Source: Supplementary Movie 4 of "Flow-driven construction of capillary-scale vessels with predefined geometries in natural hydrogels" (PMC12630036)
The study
The authors use a femtosecond laser to carve hollow channels in natural hydrogels inside microfluidic devices, seed human umbilical vein endothelial cells (HUVECs) on one side of the gel, and compare how the cells behave in the channels under static and flow culture.

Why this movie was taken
To map local cell movement in a straight, 20 µm diameter channel in collagen gel, probably under gravity-driven flow (10 mmH2O), directed from the medium channel without HUVECs towards the seeded one. Grey image: phase contrast, one frame every 15 min for 24 h, from day 2 to day 3 after seeding. Coloured mosaic along the channel: velocity field from particle imaging velocimetry, not a fluorescent marker; hue gives direction of local movement, saturation its magnitude. Single panel; a clock in hours starts at 0h. No scale bar is visible in the supplied frames.

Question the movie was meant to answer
How do cells in the channel move over time, and does their movement have any preferred direction?

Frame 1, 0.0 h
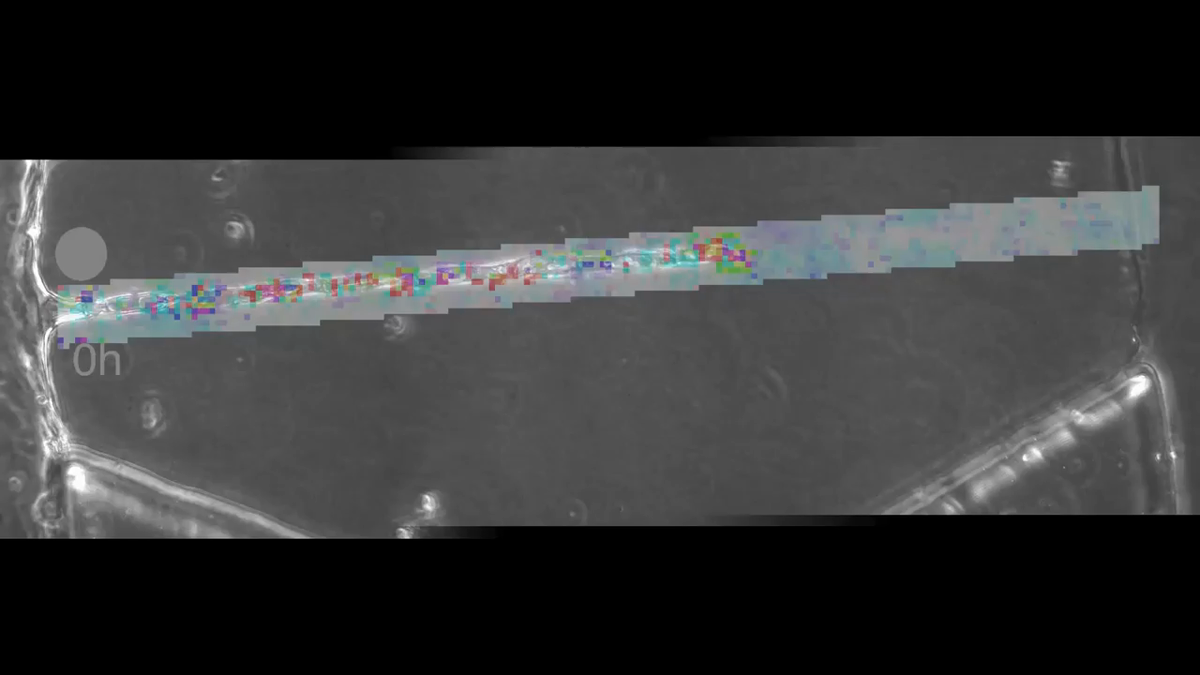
Human umbilical vein endothelial cells are colonising a laser-carved, 20 µm wide collagen tunnel that links their seeded medium channel to a cell-free one. Endothelial cells normally line vessels as a polarised monolayer: they grip matrix through integrins, pull with actomyosin, hold neighbours through VE-cadherin and sense shear at their surface. In a tube barely wider than a cell, the wall probably guides them along one axis, leaving them to go forward or back. If flow is on, as inferred, it runs from the cell-free side toward the seeded one, so invading cells advance upstream, a direction endothelial cells take in other shear experiments (PMC4798962). The movie asks whether their movement has such a bias.

Two days after seeding, cells coat the gel face on the seeded side, and elongated, refractile cells continue from it through the tunnel mouth. They form a strand reaching about 65% of the way across. Strong velocity vectors are confined to this stretch and differ in direction between adjacent patches, so cells or their protrusions are moving locally without one obvious shared heading. Vectors also cluster at the strand's tip, probably an active leading cell. Beyond it the weak, fairly uniform signal fits empty tunnel, with residual drift or noise rather than migration.

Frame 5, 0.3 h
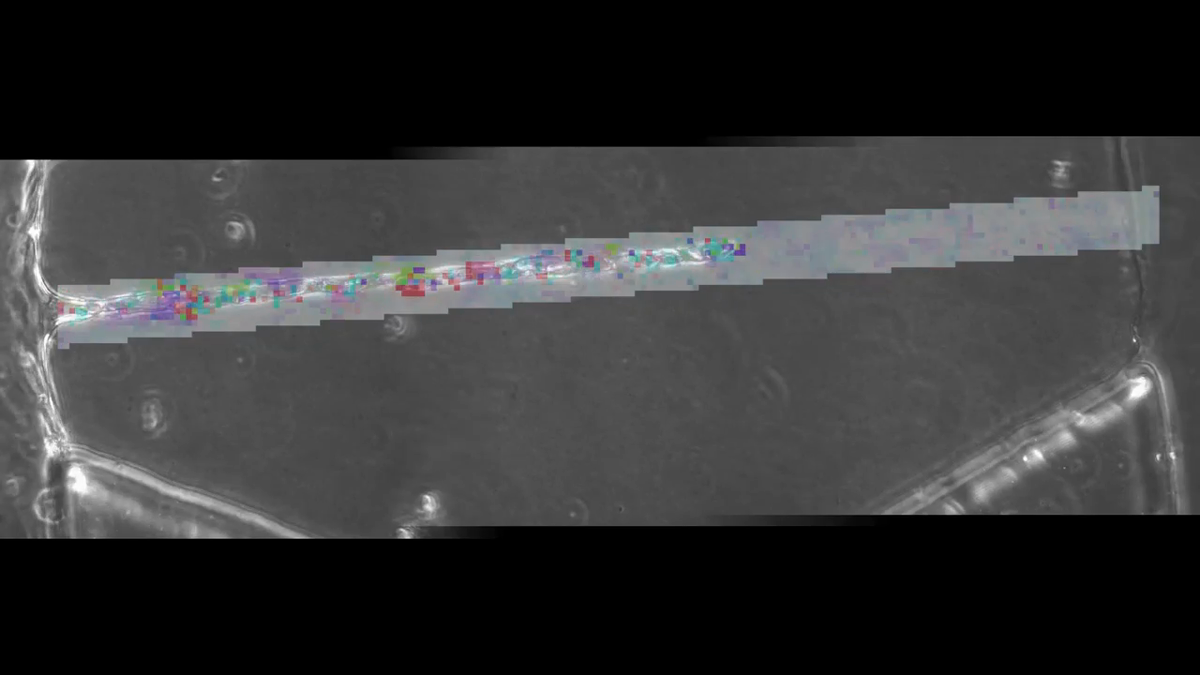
The endothelial cells are reshaping within the strand rather than extending it: over this single 15 min step the tip stays about 65% of the way across, slipping back very slightly. HUVECs average about 14 µm/h on collagen and 11 µm/h inside collagen gel (PMC6779758), so a net advance would be only about 3 µm per step and easy to miss.

Near the tunnel mouth, the cells' refractile outlines rearrange, and a neighbouring stretch shares one velocity direction across many adjacent tiles. The bare gel beside that stretch carries a weak signal in the same direction, so whole-field drift probably contributes and a cell shifting as a unit cannot be inferred. Elsewhere directions remain mixed and have changed place. Rac-driven protrusion and Rho-driven contraction, which can alternate within minutes, probably contribute, though isolated vectors may be tracking errors where cell texture changed.

The tip's velocity cluster has shrunk, so its earlier activity was not sustained. The empty tunnel's weak signal changed direction almost everywhere together, supporting drift or noise. One step is too short to judge a directional bias.

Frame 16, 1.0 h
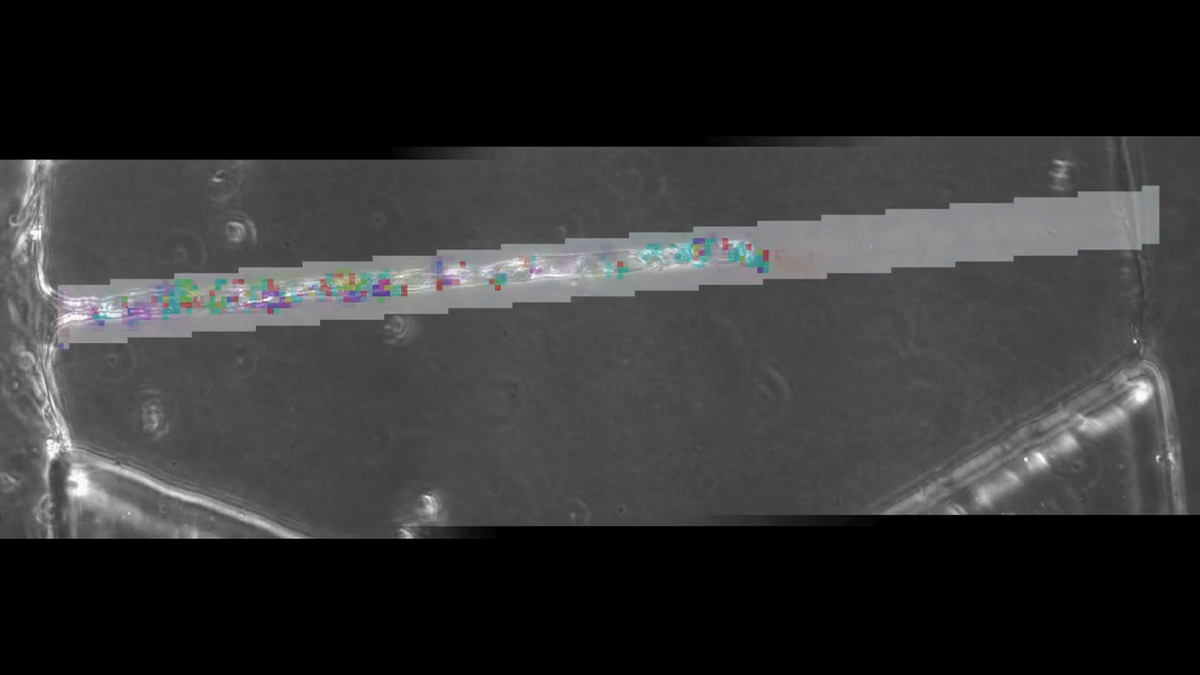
The endothelial strand is now edging into empty tunnel: over three 15 min steps its tip gains about half a strand width, roughly 15 µm/h if the cells fill the 20 µm tunnel and close to the pace of HUVECs on collagen in other work. The leading cell probably extends a Rac-driven protrusion, grips the collagen wall and pulls its body after it. Consistent with that, strong vectors return at the tip in mixed directions around 0.5 h. By 1.0 h nearly all patches just behind it point toward the cell-free exit, as if the cell body were shifting forward together. This corrects my earlier reading of fading tip activity: it is intermittent.

The followers creep the same way. Single patches still point in mixed directions, but the cells' outlines drift toward the exit by a few micrometres per hour along most of the strand, so local reshaping rides on a slow forward movement. The advance would be upstream under the inferred flow, but free space ahead could explain it equally well.

A faint signal just beyond the tip points back toward the cells. It could be collagen drawn in by the leader or a tracking edge effect.

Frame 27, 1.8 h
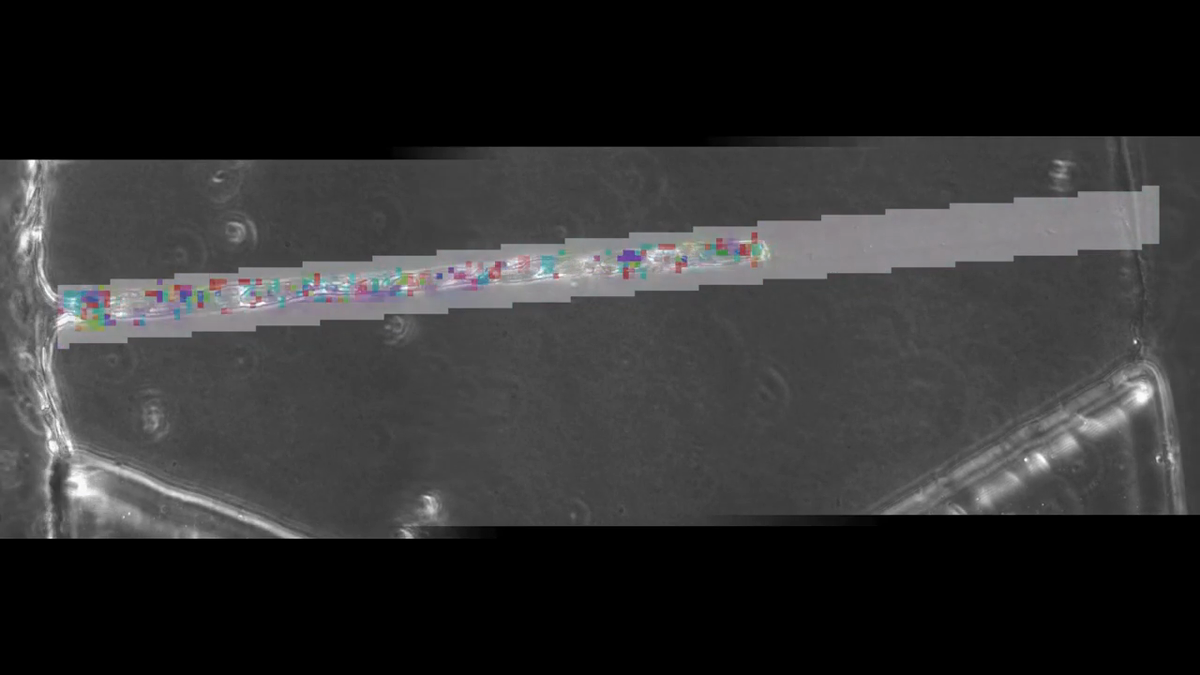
The endothelial front keeps creeping forward, then slows: the tip gains another half strand width, nearly all of it by 1.5 h, and has almost stopped by 1.8 h. It now ends in a compact, refractile front, and the patches behind the leader that agreed at 1.0 h have become mixed. The leading cell is probably still protruding and retracting with little net gain, perhaps because it remains coupled to its followers through VE-cadherin junctions. The faint signal ahead of it is gone by 1.5 h, so no lasting protrusion or pull on the gel is seen there.

The followers continue to inch toward the exit at a few micrometres per hour, while strong local activity shifts along the strand; the stretch that had quietened is active again. By 1.8 h strong vectors crowd the mouth, where cells curve from the gel face into the tunnel. A cell may be entering or just adjusting its grip there; their mixed directions cannot settle it. The slow drift of the whole strand into the tunnel is therefore clearer than any single patch, and it is in the upstream direction if flow is as inferred.

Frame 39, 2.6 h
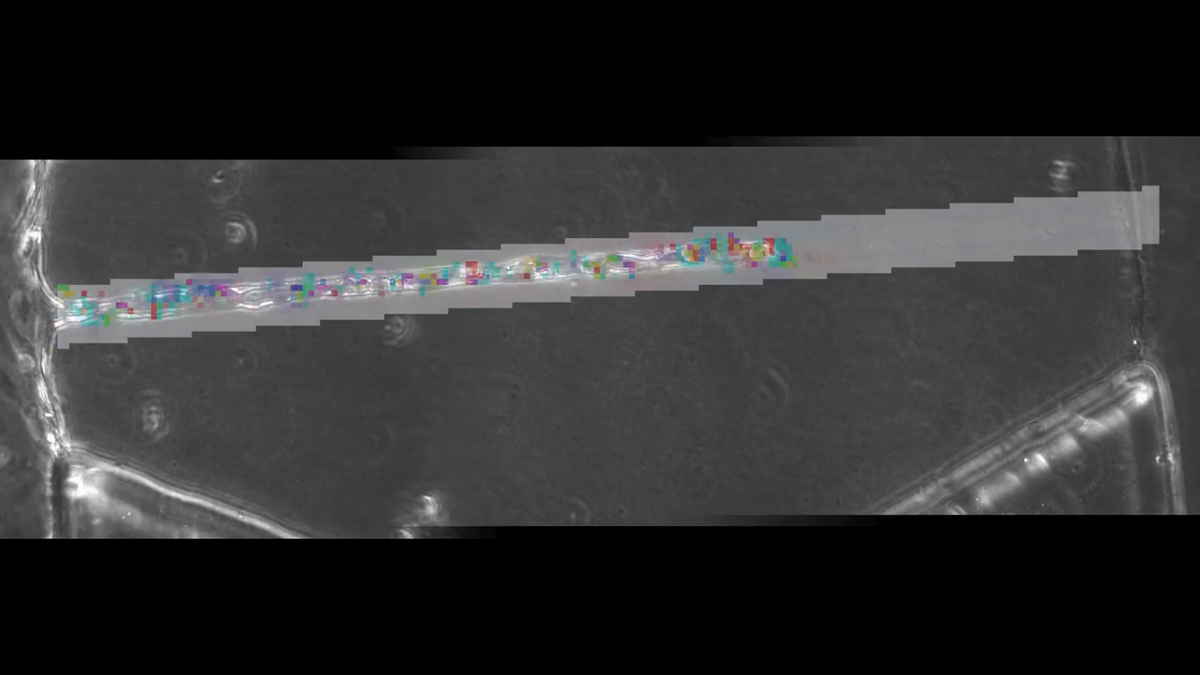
The endothelial front is slowly picking up again after its pause. The tip barely moves at first, then gains about a third of a strand width by 2.6 h, most of it after 2.0 h. The leading cell probably gains grip on fresh collagen before actomyosin contraction brings its body forward, as in a stick-and-slip cycle. Strong vectors crowd this front in mixed directions, as expected if parts of the cell extend while others retract; those at the extreme tip point toward the exit at 2.6 h, in line with an advance. A faint signal appears just ahead at 2.3 h, and could be a thin protrusion, gel displaced by the cell or a tracking edge effect.

Most followers move little in this interval. Their outlines still edge toward the exit near the mouth and mid-strand, but the stretch behind the front group shows no net shift, so the chain does not move as one block. The burst of activity at the mouth fades by 2.3 h and returns only partly, so it was probably local readjustment. Similar directions recur along much of the strand at 2.3 h but become mixed again by 2.6 h.

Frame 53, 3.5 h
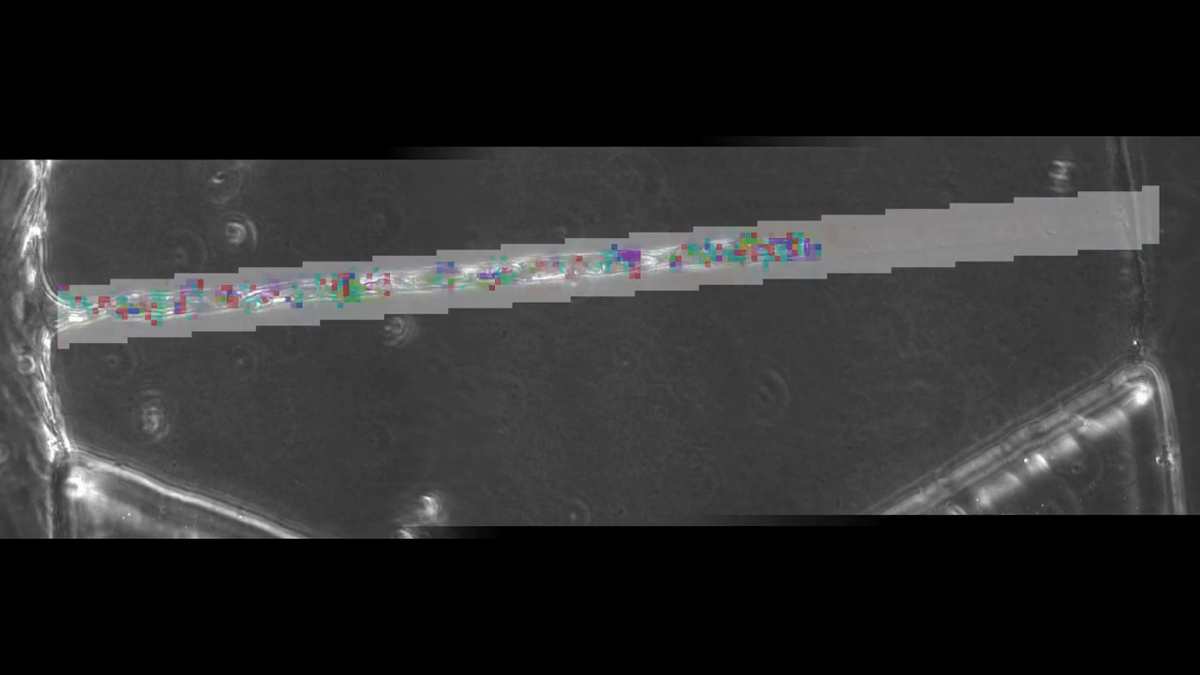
The endothelial front keeps advancing, now in small successive gains rather than one jump. It adds about one strand width by 3.5 h, roughly 20 µm if the cells fill the tunnel, a normal HUVEC pace. No full stall separates these gains, since a repeated image can look like a pause. This weakens my stick-and-slip reading: the leading cell's protrusion, adhesion and contraction probably overlap.

The cells behind the leader move with it. At 2.9 h many patches share the direction of the exit, and at 3.1 h about four in five strong patches along the strand point that way, the strongest agreement so far. The front group's outlines shift forward at a pace approaching the leader's, while cells farther back creep at a few micrometres per hour. Tension passed through junctions could couple them, though each cell may simply follow the free wall. The agreement loosens by 3.4 h, and at 3.5 h a compact group of like-directed vectors behind the leader suggests a local cell shift.

Near the mouth, the aligned patches seen at 2.6 h have broken into mixed directions, so sustained entry is not evident. The bias toward the exit is thus shared by front and followers, but graded along the chain.

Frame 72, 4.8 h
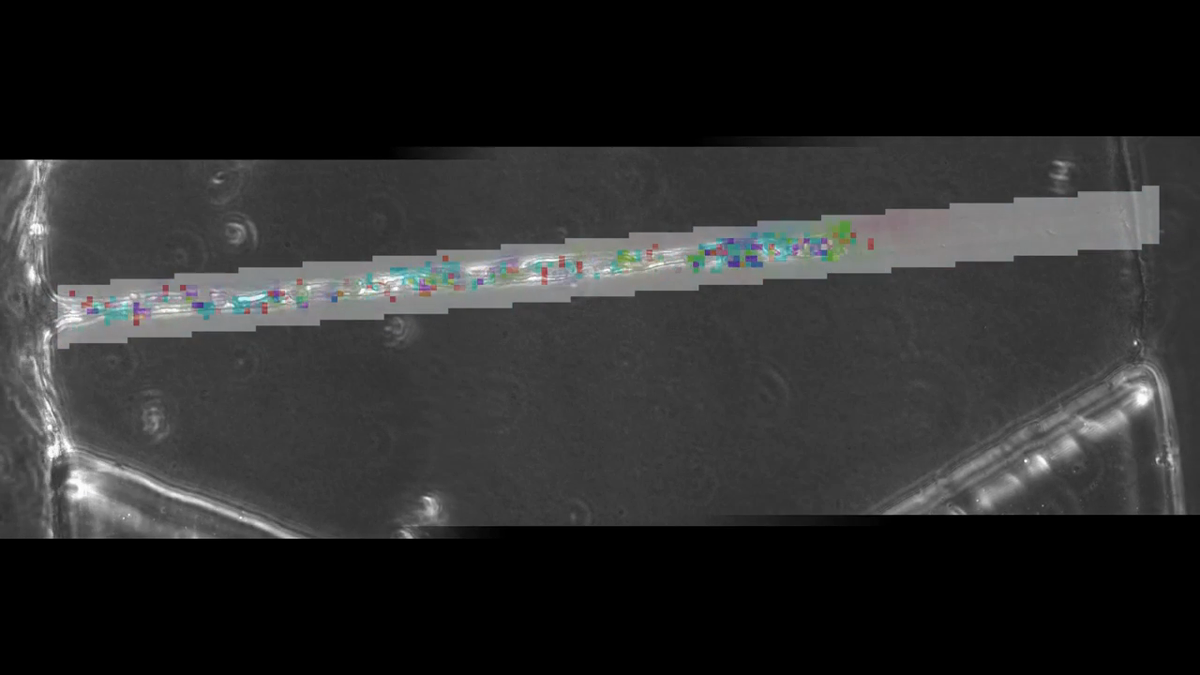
The leading endothelial cell keeps pushing into empty tunnel in small, fairly even steps. The front gains about one strand width by 4.8 h, around 15–20 µm/h if the cells fill the tunnel. This steadiness further weakens the stick-and-slip idea and fits continuous protrusion and adhesion turnover.

Movement is strongest in the leader and the cells just behind it, whose outlines travel toward the exit about as fast as the tip. Cells farther back advance only a few micrometres per hour, and a thin stretch opens between these two groups from about 4.6 h, as expected if the faster front pulls away from the slower chain. At 4.2 h many patches share the exitward direction, but the weak signal of the whole tunnel agrees with it, so drift contributes; the agreement breaks up by 4.4 h. A faint signal ahead of the tip at 4.6 h is confined near the cell and points back toward it. Collagen drawn in by the leader would look like this; in other sprouts, protrusions pull matrix toward the sprout base (PMC6946139). A tracking edge effect is still possible.

At the mouth, cells remain stretched along the tunnel axis, with scattered, changing vectors and no clear entry.

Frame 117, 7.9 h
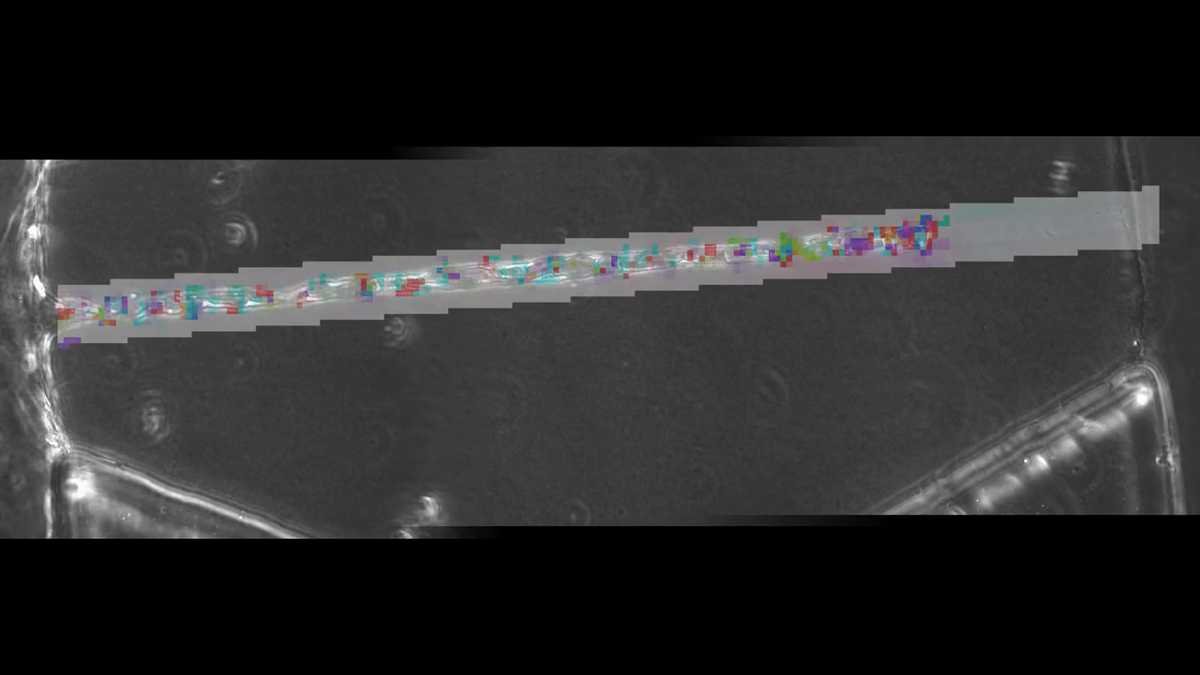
The leading cells pull away from the chain and then are rejoined: the front gains about three strand widths to about 80% of the way across, near 20 µm/h if cells fill the tunnel, while the followers cannot keep pace at first.

The thin link behind the front group stretches into a thread by 6.1 h. The front end of the followers becomes a bright, round body by 6.4 h and slips back about half a strand width by 6.9 h, leaving a gap of one to two strand widths. Recoil of a cell whose tether has weakened fits this best; mitotic rounding is possible, but no daughters are resolved. From 7.2 h this end elongates again and moves forward, and by 7.9 h it has nearly closed the gap. Meanwhile the leader also separates from the cell just behind it between about 6.7 and 7.7 h, held by fine strands, then is caught up. Contacts are therefore stretched and remade without stopping the leader, which weakens my suggestion that followers restrain it.

The faint signal ahead points mostly back toward the cells but flips at times, as pulled and released collagen would. Cells nearer the mouth continue their slow advance toward the exit.

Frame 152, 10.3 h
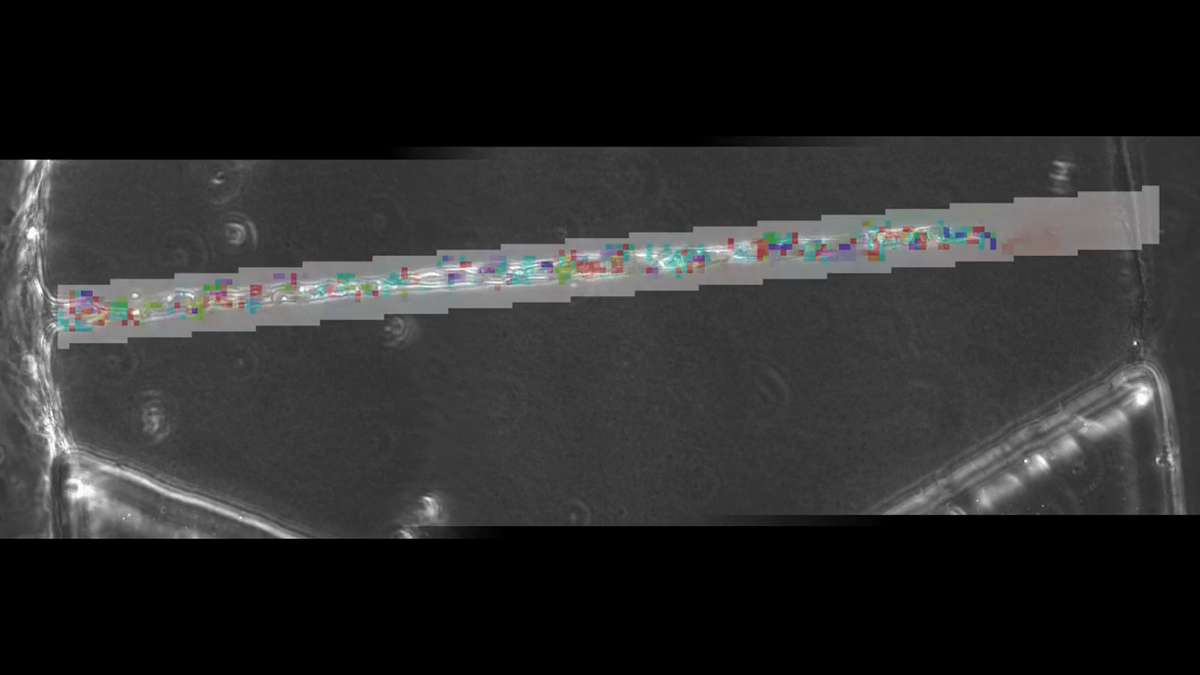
The leading endothelial cell loses its steady pace: the tip slips back at 8.2 h and gains only about half a strand width by 9.1 h, then resumes and adds a little over one strand width by 10.3 h, reaching about 87% of the way across. Strong, mixed vectors persist at the tip during the slow phase, so the leader probably keeps protruding and retracting with little net gain.

The cells behind it keep advancing toward the exit, at roughly 8–10 µm/h in the front half of the chain and 2–4 µm/h farther back, if the cells fill the tunnel. They catch up with the slowed leader, and only a short thin link is visible behind it again by 10.2 h. Renewed junctional restraint could explain the slowdown, but so could adhesion turnover within the leader.

Just inside the mouth, the strand narrows to a neck about half its earlier width between about 8 and 10 h. Cells moving on faster than others replace them would leave such a thin link, and contraction could add to it. Vectors crowd the mouth by 10.3 h, so replacement may be starting, but entry cannot be followed yet.

The faint signal ahead of the tip at 8.3, 9.1 and 10.3 h points back toward the cells, so pulling on collagen remains plausible.

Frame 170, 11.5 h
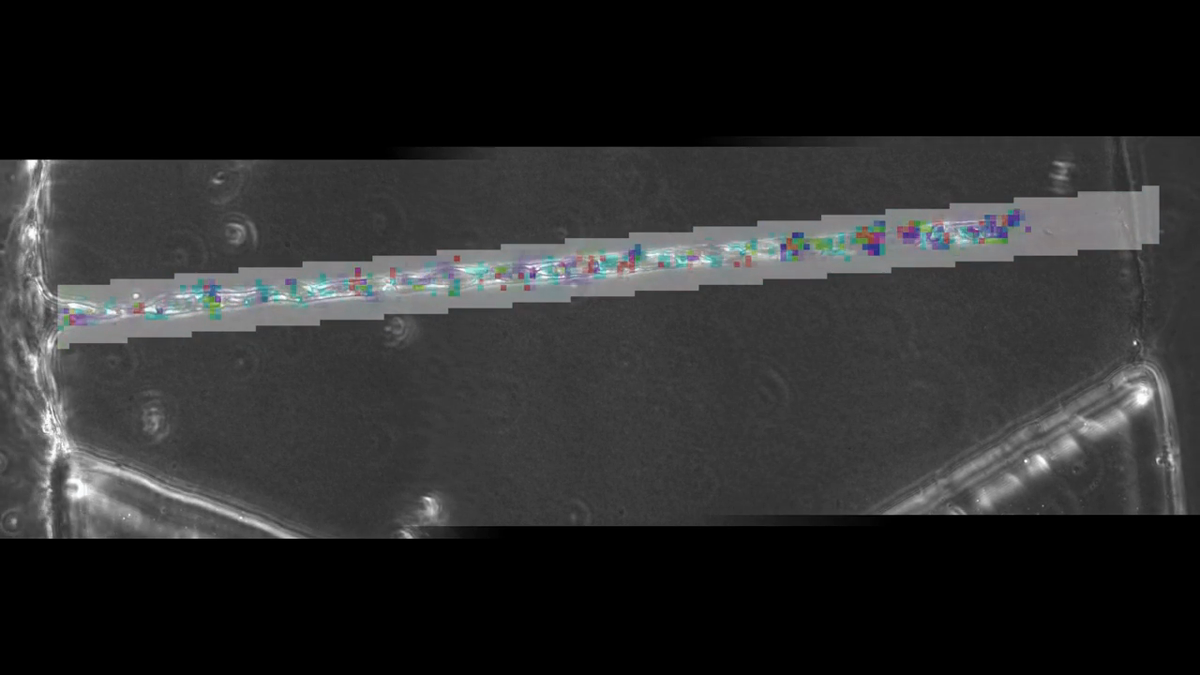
The leading endothelial cell advances a further half strand width, to nearly 90% of the way across, then pauses while it draws in its rear. The tip makes its gain by about 11.0 h and slips back slightly; from 11.0 to 11.5 h the leader becomes shorter and brighter as its back end moves forward. Actomyosin contraction with release of rear adhesions probably does this, which fits vectors through the leader's body agreeing better at 11.5 h, mostly toward the exit, than at 10.9 h. Small isolated vectors appear just ahead of the tip at 11.1 and 11.3 h, which modestly supports fine exploratory protrusions.

As the rear moves up, the link to the follower stretches into a faint thread about two strand widths long by 11.5 h. The followers still move toward the exit, faster in the front half of the chain than near the mouth, so contact is thinned but the chain is not left behind.

The faint signal ahead at 10.9 h points back toward the cells but lies well away from the tip, so pulled collagen and noise are both possible. Near the mouth, cells stay slender and axial, with the strand still thin just inside it, and their vectors quieten by 11.5 h.

